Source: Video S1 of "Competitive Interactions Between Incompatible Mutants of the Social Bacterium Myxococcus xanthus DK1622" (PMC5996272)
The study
The authors made random transposon insertion mutants of M. xanthus DK1622, a predatory soil bacterium whose cells move over surfaces in swarms. They placed colonies side by side on agar, and also grew strains alone and mixed, to study how close relatives interact.

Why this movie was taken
It follows two neighbouring colonies under a microscope. Left: SI01, a mutant with a single insertion in MXAN_0049, a gene for a hypothetical protein. Right: DK1622, the wild-type parent strain. No fluorescent marker or dye is mentioned for this movie; the frames show unlabelled colonies in brownish transmitted-type light. In the paper's side-by-side assays, 3 µl drops of cells (5 × 10^9 per ml) were placed 7 mm apart on CTT growth agar and kept at 30°C for 5 days; whether the movie used exactly these conditions is not stated. Frame interval, total duration, magnification and scale are not given, and no clock or scale bar is visible in the two frames checked.

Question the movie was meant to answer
How do the edges of the two colonies, and the space between them, change over time?

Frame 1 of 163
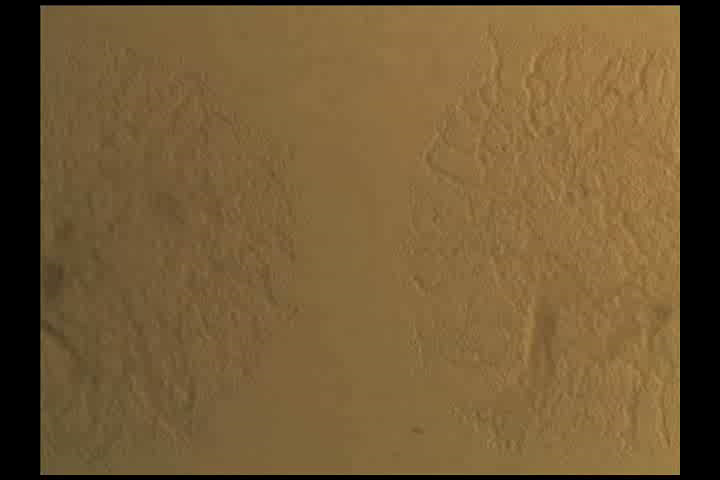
Two swarms of *Myxococcus xanthus* face each other across agar that neither has visibly colonised: the SI01 mutant, disrupted in MXAN_0049, and its parent, DK1622. Each colony is a crowd of rod-shaped cells that, as known from other work, spread by two engines. Type IV pili extend, grip neighbouring cells and their polysaccharide, and retract, hauling groups forward; Agl–Glt gliding complexes push against the surface and also carry lone cells. Cells reverse every several minutes, so a swarm gains ground only through net outward bias and growth.

Both swarms have already spread as thin, convex fronts, closest where their bulges face each other. In this unlabelled view, relief gives the contrast. DK1622 shows branching, looping ridges and a ragged margin with an angular projection, consistent with cohesive groups moving together; SI01 looks finer-grained and lower, although uneven lighting could exaggerate that difference. Individual cells are not resolved, and one frame cannot show movement.

The experiment asks whether these near-identical relatives will close the gap and merge, stop at a boundary, or harm one another. Contact-dependent toxin exchange would need touching cells, whereas a secreted factor could act across the agar. So far, no contact is visible.

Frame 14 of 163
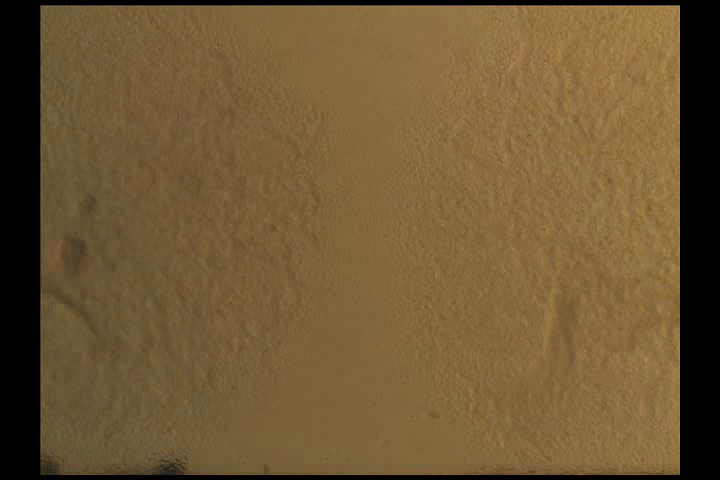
Both swarms are still expanding into the bare agar, with no sign that either is being held back at a distance. The smooth strip between them has narrowed by roughly two fifths. Measured against fixed marks, because the field itself shifts, the two thin fronts have gained comparable ground, each about a fifth of the starting gap. Each front is now fringed by a fine-grained sheet, and DK1622 has filled the notches along its margin. Cells probably move out from the crowded rafts and spread thinly ahead, with pili and gliding motors supplying the movement and growth adding cells behind.

DK1622's looping ridges have faded into granular relief much like the mutant's, so the contrast between the strains in the first view was not a lasting difference. The movie steps between still photographs, each held for several frames, so elapsed time is hidden, speeds cannot be read, and part of the thin fringe may simply have been too faint in the first picture.

The fronts still have no visible contact, so contact-dependent killing has had no evident opportunity here.

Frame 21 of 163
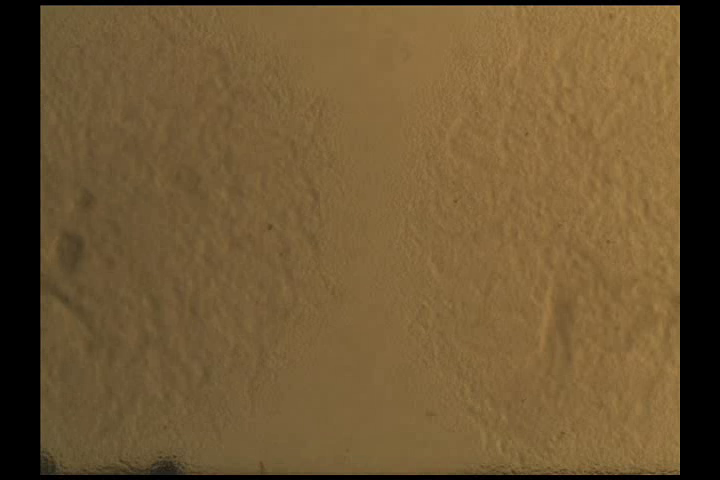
Both swarms gain a little more of the gap, this time mainly as coarser, more crowded relief filling in behind the thin margins, which themselves advance little. Where the bulges are closest, a faint, fine grain extends from SI01 beyond its coarser edge, and DK1622 has a similar fringe; the clean agar left between them is under a third of its starting width. Above and below, where the fronts curve apart, the agar remains bare. The two coarse edges move by similar small amounts, so neither strain is outpacing the other. This fits thin layers of cells leading while denser groups and growth fill in behind, though single cells still cannot be resolved.

The coarser relief in both colonies is weak evidence for thickening, because some fixed specks sharpen along with it, suggesting a slight focus change.

Neither swarm shows a retreating edge, a cleared zone or a raised boundary. Any diffusible inhibitor is therefore not visibly stopping either strain at this distance. The fringes may be nearly touching at the narrowest point, but contact cannot be confirmed, so cell-to-cell antagonism remains untested.

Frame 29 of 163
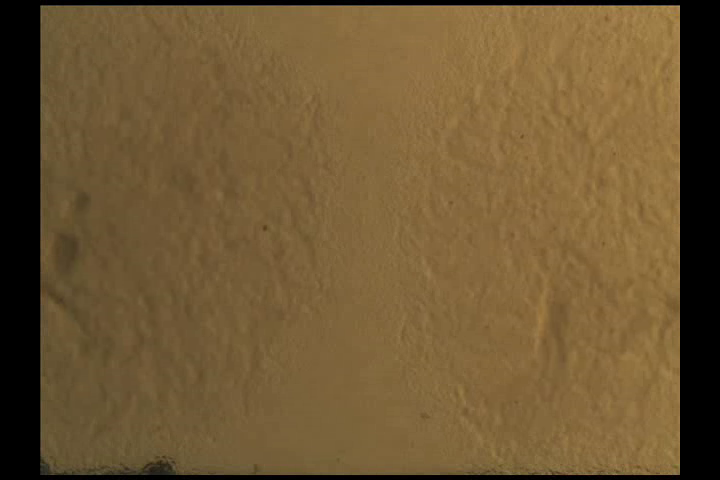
Both swarms keep filling the gap, and at its narrowest point their thin leading sheets now probably meet. Fine grain runs almost continuously from the SI01 margin to the DK1622 margin there, about twice as strong in the strip as before, while the agar stays much smoother above and below, where the fronts curve apart. After allowing for a small field shift, the coarser edges of SI01 and DK1622 have both edged forward by a similar small amount, so the two strains contribute comparably to this part of the closure.

Inside both colonies the relief rearranges without net displacement, and DK1622 again shows some curved, branching ridges. This fits cells regrouping as they reverse and align with neighbours while the margin gains ground, although changing focus and compression soften the detail.

If the fringes have met, cells of the two strains could now touch, and contact-dependent effects become possible. None is visible yet: no clearing, retreat or raised seam. Sparse contact, or too little time, could explain that as well as compatibility.

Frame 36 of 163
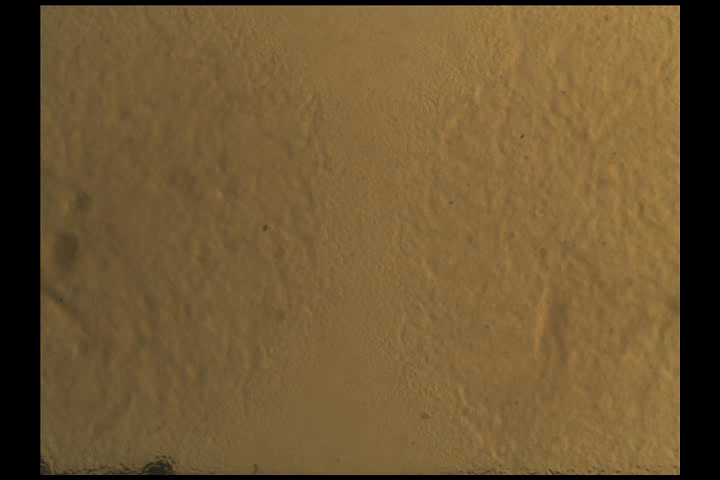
The joined swarms did not change. The same picture is held throughout these frames: ridges, specks and fine grain all stay in place, and the grain only looks clearer partway through because the compressed image is refreshed. No biological time can therefore be read here, and the apparent gain of grain is not cells spreading.

The clearer view does support the earlier inference that the two strains' sheets touch. Fine grain crosses the narrow strip where the bulges face each other, while the wedge of agar below is still smooth and the one above only faintly grainy. Cells of both strains could now meet in this thin layer, although the grain cannot be assigned to either strain and mixing cannot be shown. No clearing, retreat or raised seam is visible, but this stretch cannot test whether antagonism is developing.

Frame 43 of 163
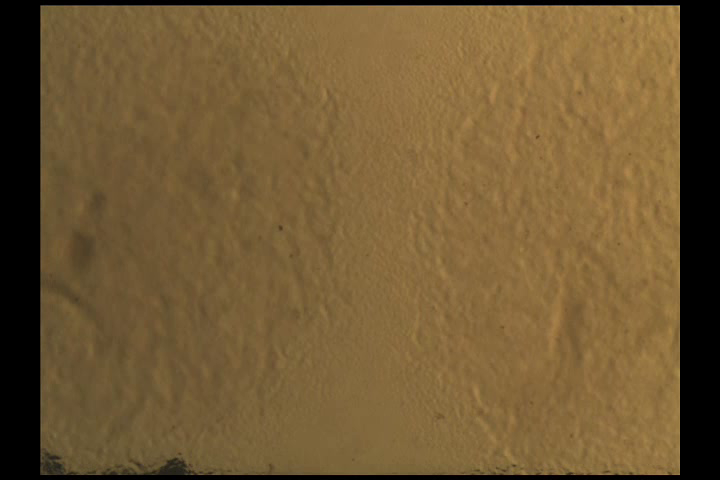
The two swarms stay joined through the thin sheet between them while DK1622's crowded relief pushes farther into it. Both dense margins appear displaced, but most of that is a field shift shared with the fixed specks. Once it is removed, DK1622's coarser grain still reaches about a tenth to a fifth of the starting gap closer to SI01, whereas SI01's dense edge gains little.

The sheet's grain also extends farther into the wedge above. This would fit cells moving and growing into the shared layer while rafts realign behind it, with the wild type supplying more of the filling in this step. The change comes in one jump between still pictures, so no rate can be inferred; specks are no sharper than before, which argues against refocusing as the whole explanation.

With the grain persisting and no clearing, retreat or seam, neither strain has visibly excluded the other. Damage to individual cells, or mixing between the strains, would remain undetected here.

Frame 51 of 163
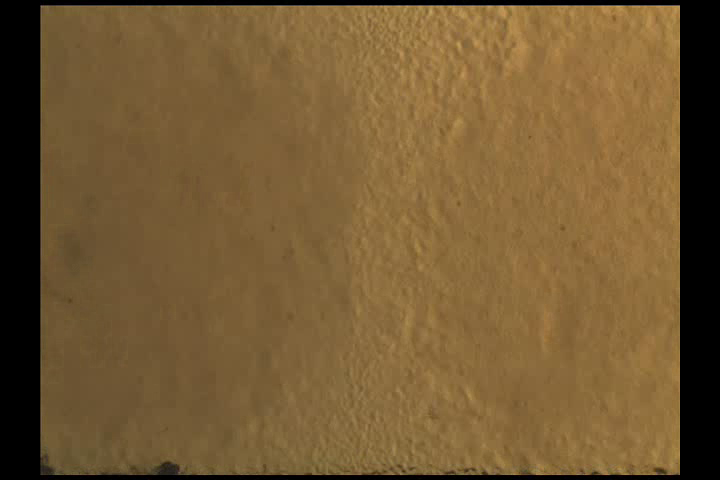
The two swarms now cover the whole strip between them, including the wedges of agar above and below that had stayed smooth. Grain first spreads a little farther across the strip and wedges, then dense, coarse grain replaces the thin sheet there, so many more cells have probably entered and grown in the shared layer, piling into small groups. In the second step SI01's dense edge also advances, by about a fifth of the starting gap at its bulge and more just above and below it, well beyond the small field shift. It stops close to the line where the thin sheets first met.

Both changes are jumps between still pictures, so they need not be sudden surges.

SI01's interior loses about half of its relief. A speck within SI01 blurs strongly while a speck beyond the colonies' dense parts stays sharp, so a thicker, smoother cell layer over the speck is more likely than a change of focus for the whole field. SI01 keeps a distinct curved edge against the grainy band, so the colonies are joined but have not visibly blended. Whose cells fill the band is unknown. Neither side shows clearing or retreat, so any antagonism has not stopped cells occupying the junction.

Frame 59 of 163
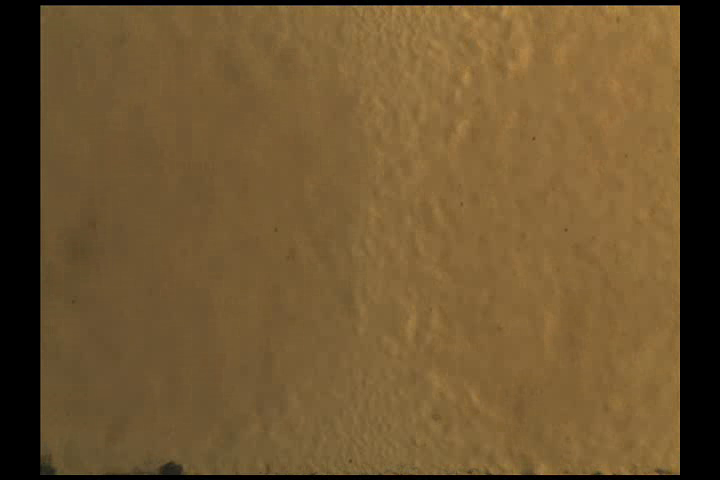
The shared band between the joined swarms becomes smoother: its dense fine grain gives way to fewer, broader bumps, most clearly on the DK1622 side. The wedges where the fronts curve apart lose about half their fine grain too, but the lower one remains the grainiest part of the junction. Cells have probably kept filling the hollows between small groups, through growth and local movement, so the youngest layer is evening out as the colony interiors did earlier. The wedges, colonised last, would be expected to lag.

The change comes as one jump between still pictures, so its speed is unknown. Several fixed specks stay as sharp as before, so a general blur alone does not explain the lost grain.

SI01's edge lies along the same line, once the shift is allowed for, and is as distinct as before. The band shows no clearing, retreat or raised seam. Smoothing could also reflect loss of cell groups, but nothing here shows cells dying, and strain mixing remains unreadable.

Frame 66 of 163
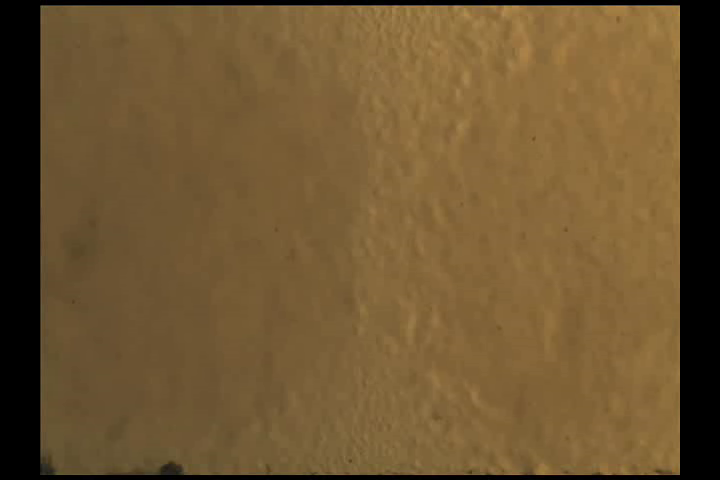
The joined swarms did not change, and these frames cannot show whether they would have. The same picture is held throughout, so SI01's smooth sheet, the bumps on the DK1622 side and the grainy wedges keep exactly their shapes and places. Any flicker is compression.

The held view still shows how the junction is arranged. SI01's dense layer ends at a distinct curved edge, DK1622's side is bumpy right up to it, and the last-colonised wedges keep a finer grain. The two populations are in contact without having visibly blended. Because no time passes, the steady edge is no evidence for or against mixing, and it says nothing about retreat, clearing or slow killing.

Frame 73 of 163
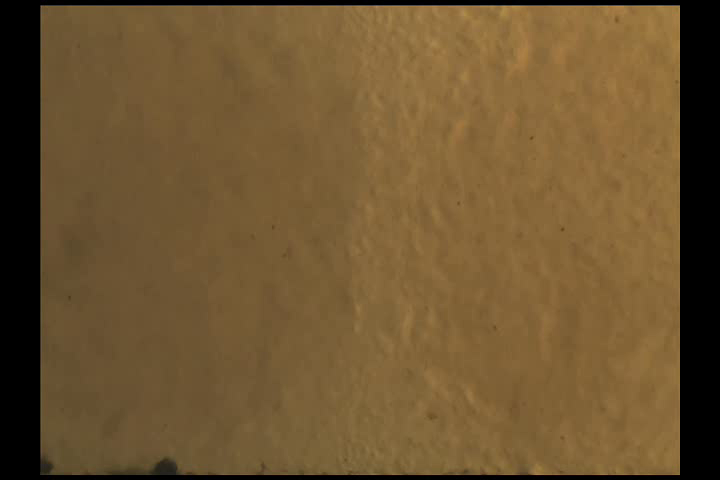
The two swarms hold their junction while the last-colonised wedges smooth out. Fine grain in both wedges falls by roughly a third in one step between still pictures, whereas the central band hardly changes. Specks are as sharp as before or sharper, so blur does not explain the loss. Cells there are probably filling the hollows between small groups, as expected if these younger layers lag behind the central band. How long this took cannot be read.

Relative to fixed specks, SI01's curved edge has not advanced or retreated where the bulges met, and DK1622's larger bumps and branching ridge keep their shapes and places. Cells could still be reversing and gliding within these layers without changing the relief. The colonies remain in contact with no clearing or raised seam, but this stability cannot distinguish compatible strains from an antagonism too slow to show.

SI01's diffuse dark patch is fainter, so there is no sign of cells gathering into an aggregate.

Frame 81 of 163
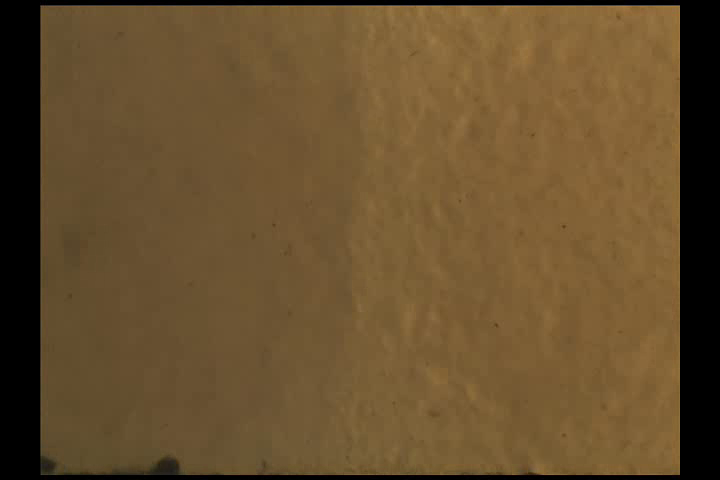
SI01's smooth sheet becomes continuous farther into the wedges above and below the junction, so its curved edge looks straighter. The filling comes in two jumps between still pictures: the wedges first lose more of their grain while the field brightens slightly, then the darker SI01 tone reaches farther along the edge both above and below. Cells are probably still filling hollows through growth and local movement, with the last-colonised wedges catching up.

Where the bulges first met, SI01's edge has not moved relative to fixed specks, so straightening comes from the wedges filling and not from one strain pushing back the other. In the second jump the whole field dims and the specks lose some contrast, so a lamp and focus change probably accounts for the slightly softer bumps on the DK1622 side.

The SI01 edge therefore persists as both sides smooth, suggesting a lasting difference in cell density or organisation across it. No clearing, retreat or raised seam shows antagonism, and mixing remains unreadable.

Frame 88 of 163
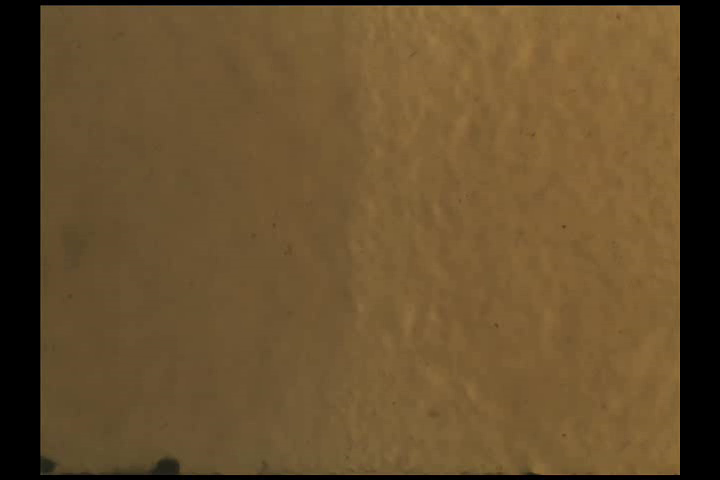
The joined swarms did not change; the same picture is held throughout, so no time passes in which cells could have moved. SI01's smooth sheet meets the bumpier DK1622 side along the nearly straight edge reached in the previous step.

The arrangement itself is still informative. The edge lies along the line where SI01's dense layer stopped when the strip first filled, so the junction has stayed in one place while the layers on both sides smoothed and the wedges filled. That suggests the two populations are not freely blending, or that their layers differ in density or cohesion. These frames add nothing to that evidence: the persistence of small bumps here says nothing about mixing, retreat or killing.

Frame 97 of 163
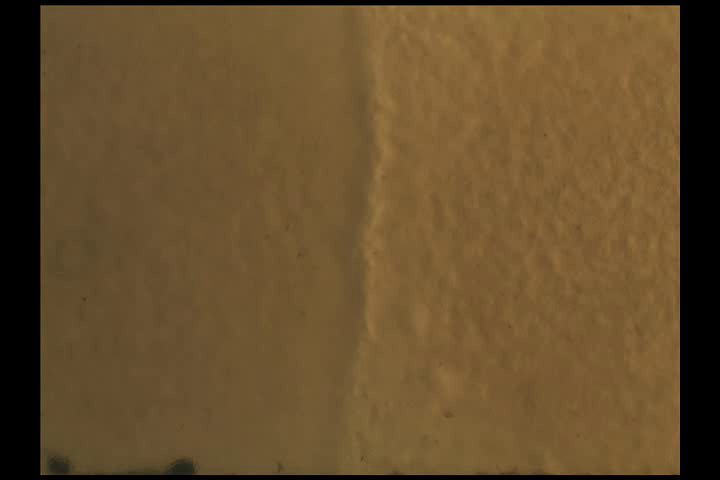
The two swarms now meet at a sharply defined boundary, the first raised or sunken seam between them and the clearest sign that their layers stay separate instead of blending. Along most of the junction, a dark band on the SI01 side lies against a thin bright rim on the DK1622 side. This paired shading suggests a slope in the cell layer, but not whether it is a ridge, groove or step.

After allowing for the field shift, the seam lies where SI01's edge has been since the strip filled, so neither strain has gained ground. Cells may be piling up or thinning where the strains touch. In other work, MXAN_0049, the gene hit in SI01, encodes the immunity protein against a DNA-cutting toxin, MXAN_0050 [PMC12077131], and deleting the type VI secretion genes thought to deliver it removes the boundary [PMC6627406]. SI01 cells touching DK1622 may therefore be poisoned here, although differing density or cohesion could also give this relief, and no killing is visible.

The edge sharpened slightly in a first step as the wedges smoothed further, then mostly in a second, as finer grain appeared in both interiors, especially DK1622. Some specks fade while another does not, so refocusing may contribute.

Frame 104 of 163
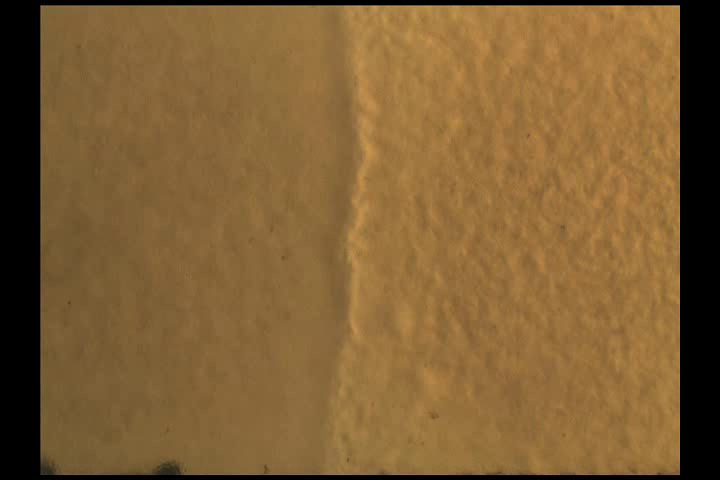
The two swarms still meet along the same boundary, and neither strain has gained ground: its bends, and even DK1622's larger bumps, shift only as far as the fixed specks do. In one step between still pictures the field brightens and the boundary stands out more crisply, with a knobbly rim on the DK1622 side and a dark band beside SI01.

Brighter light alone does not explain this. Relative to its immediate surroundings, the rim has gained about a third in contrast, although specks have sharpened too, so refocusing probably supplies part of the gain. That the boundary persists under different lighting makes it more likely to be a real slope in the cell layer. The recovery of brightness also favours a lamp or exposure change over thicker layers as the cause of the earlier dimming.

Cells probably still glide and reverse on each side without net exchange large enough to blur the edge. That fits restricted mixing, whether from antagonism or from different cohesion, but no clearing or retreat shows that either strain is killing the other.

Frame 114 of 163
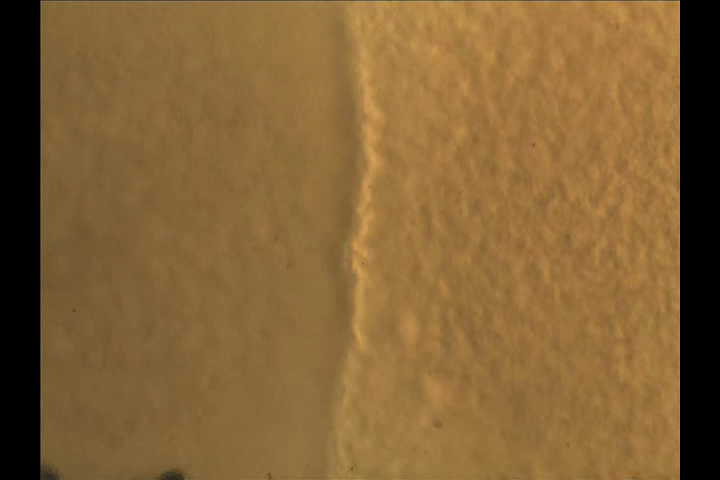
The two swarms hold their boundary in place while the slope along it probably steepens. In one step with a field shift, the rim on the DK1622 side becomes brighter and more continuous, gaining about another third in contrast relative to its surroundings, and the seam is easier to follow into its lower stretch. Relative to fixed specks, its bends have not moved, so neither strain has gained ground.

Overall brightness barely alters this time and DK1622's interior grain is hardly sharper, so a lamp change explains little. Some specks within SI01 fade, however, so a focus change may contribute. This strengthens the case for real relief building at the contact line, where cells may be piling up because they cannot pass into the other layer, or thinning on one side.

DK1622's larger bumps persist and SI01 stays smooth, so any rearrangement is local. Blocked mixing, through antagonism or through differing cohesion, would fit; no widening clear zone shows cells being lost.

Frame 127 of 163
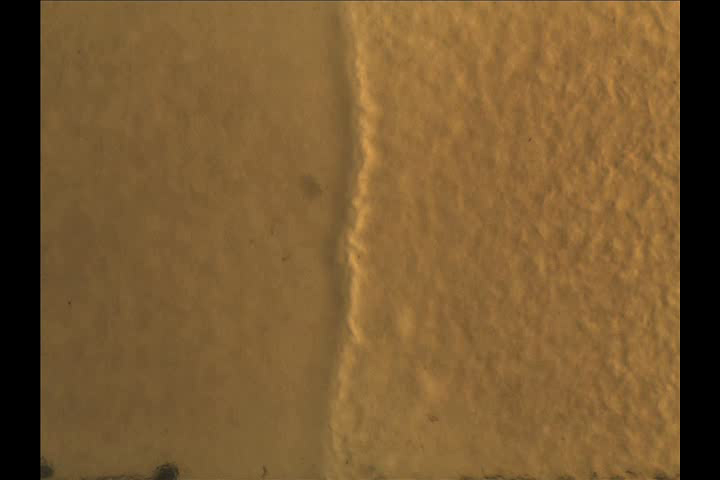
The two swarms keep their boundary in place while DK1622's interior, well back from the contact line, develops coarser relief. The first of two steps between still pictures changes little; in the second, relief in the deepest part of DK1622 rises by about a quarter, while the zone bordering the seam keeps its smoother surface. Cells there may be gathering into denser groups or small ridges as they move, align and grow. Because the coarsening is greatest away from SI01, it does not look like a response to contact. The light dims slightly and specks are no sharper, so refocusing is not an obvious cause, though a local change in focus cannot be excluded.

The seam's bends shift only as far as the fixed specks, so neither strain has gained ground. Its rim is unchanged in the first step and gains about a fifth in contrast in the second, which fits relief still building slowly at the contact line. This persistence fits restricted mixing, with no widening clear zone to show killing.

A small, blurred dark spot appears within SI01 near the boundary only in the last step. It could be an early cell aggregate, but out-of-focus debris is as likely until it persists or grows.

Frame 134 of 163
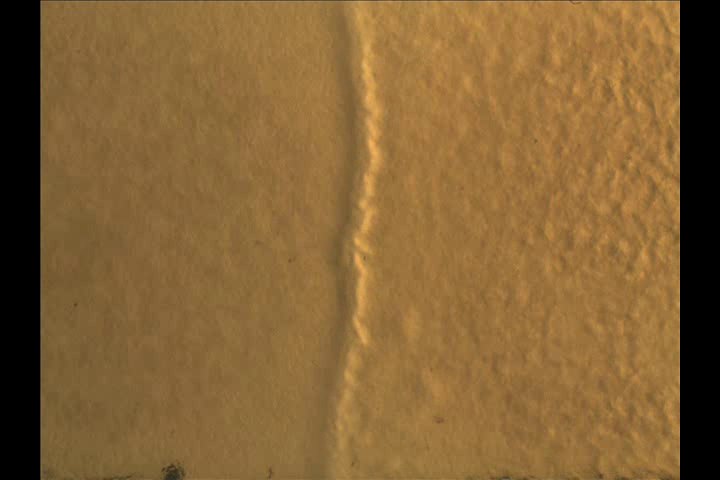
The two swarms keep their separate layers, and the seam between them is now more continuous. In one step between still pictures, the rim on the DK1622 side strengthens, including along its lower stretch, while the dark band beside SI01 persists. The field brightens too, but the rim gains about a quarter in contrast relative to its own surroundings, so brightness does not account for it; slightly sharper specks leave refocusing as a partial cause. Cells may still be piling up where they cannot enter the neighbouring layer. Allowing for the field shift, the seam's bends have not clearly moved, and neither strain has gained ground.

DK1622's coarse relief is essentially unchanged: the deep interior stays ridged, and the smoother zone beside the seam stays smooth. The coarsening seen in the previous interval has therefore lasted through a change of lighting, which favours real cell groups or ridges over an effect of the lamp.

The dark spot in SI01 vanishes abruptly, so it was probably out-of-focus debris and not a developing aggregate. No widening clear zone shows killing; restricted mixing remains the best-supported reading.

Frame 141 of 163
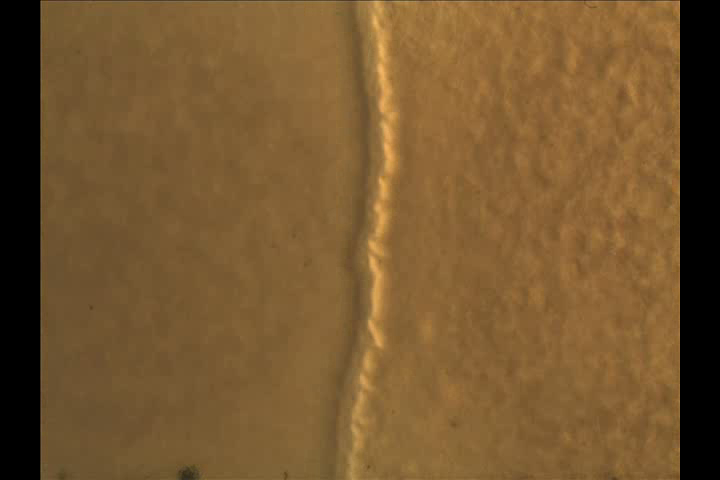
The two swarms stay apart along a boundary that holds its position while its relief becomes more sharply defined. In one step between still pictures, the rim on the DK1622 side turns crisp and knobbly, now along its lower stretch too, and the dark band beside SI01 narrows to a cleaner line. This is the largest gain so far: the rim's contrast relative to its surroundings rises by about half, although the field dims. The bends and kinks shift only as far as the fixed specks, so neither strain has gained ground. The knobs are probably small cell groups packed at the contact line, where cells cannot readily pass into the neighbouring layer.

In the same step DK1622's fine interior grain weakens and some specks fade, so refocusing could explain part of the contrast, and DK1622's softer relief need not mean its groups are dispersing. Because the rim sharpens while the interior blurs, the two may lie at different heights, which would suit a ridge or step of cells. The lasting seam strengthens the case for restricted mixing, but it still shows no widening clear zone and cannot separate antagonism from differing cohesion.

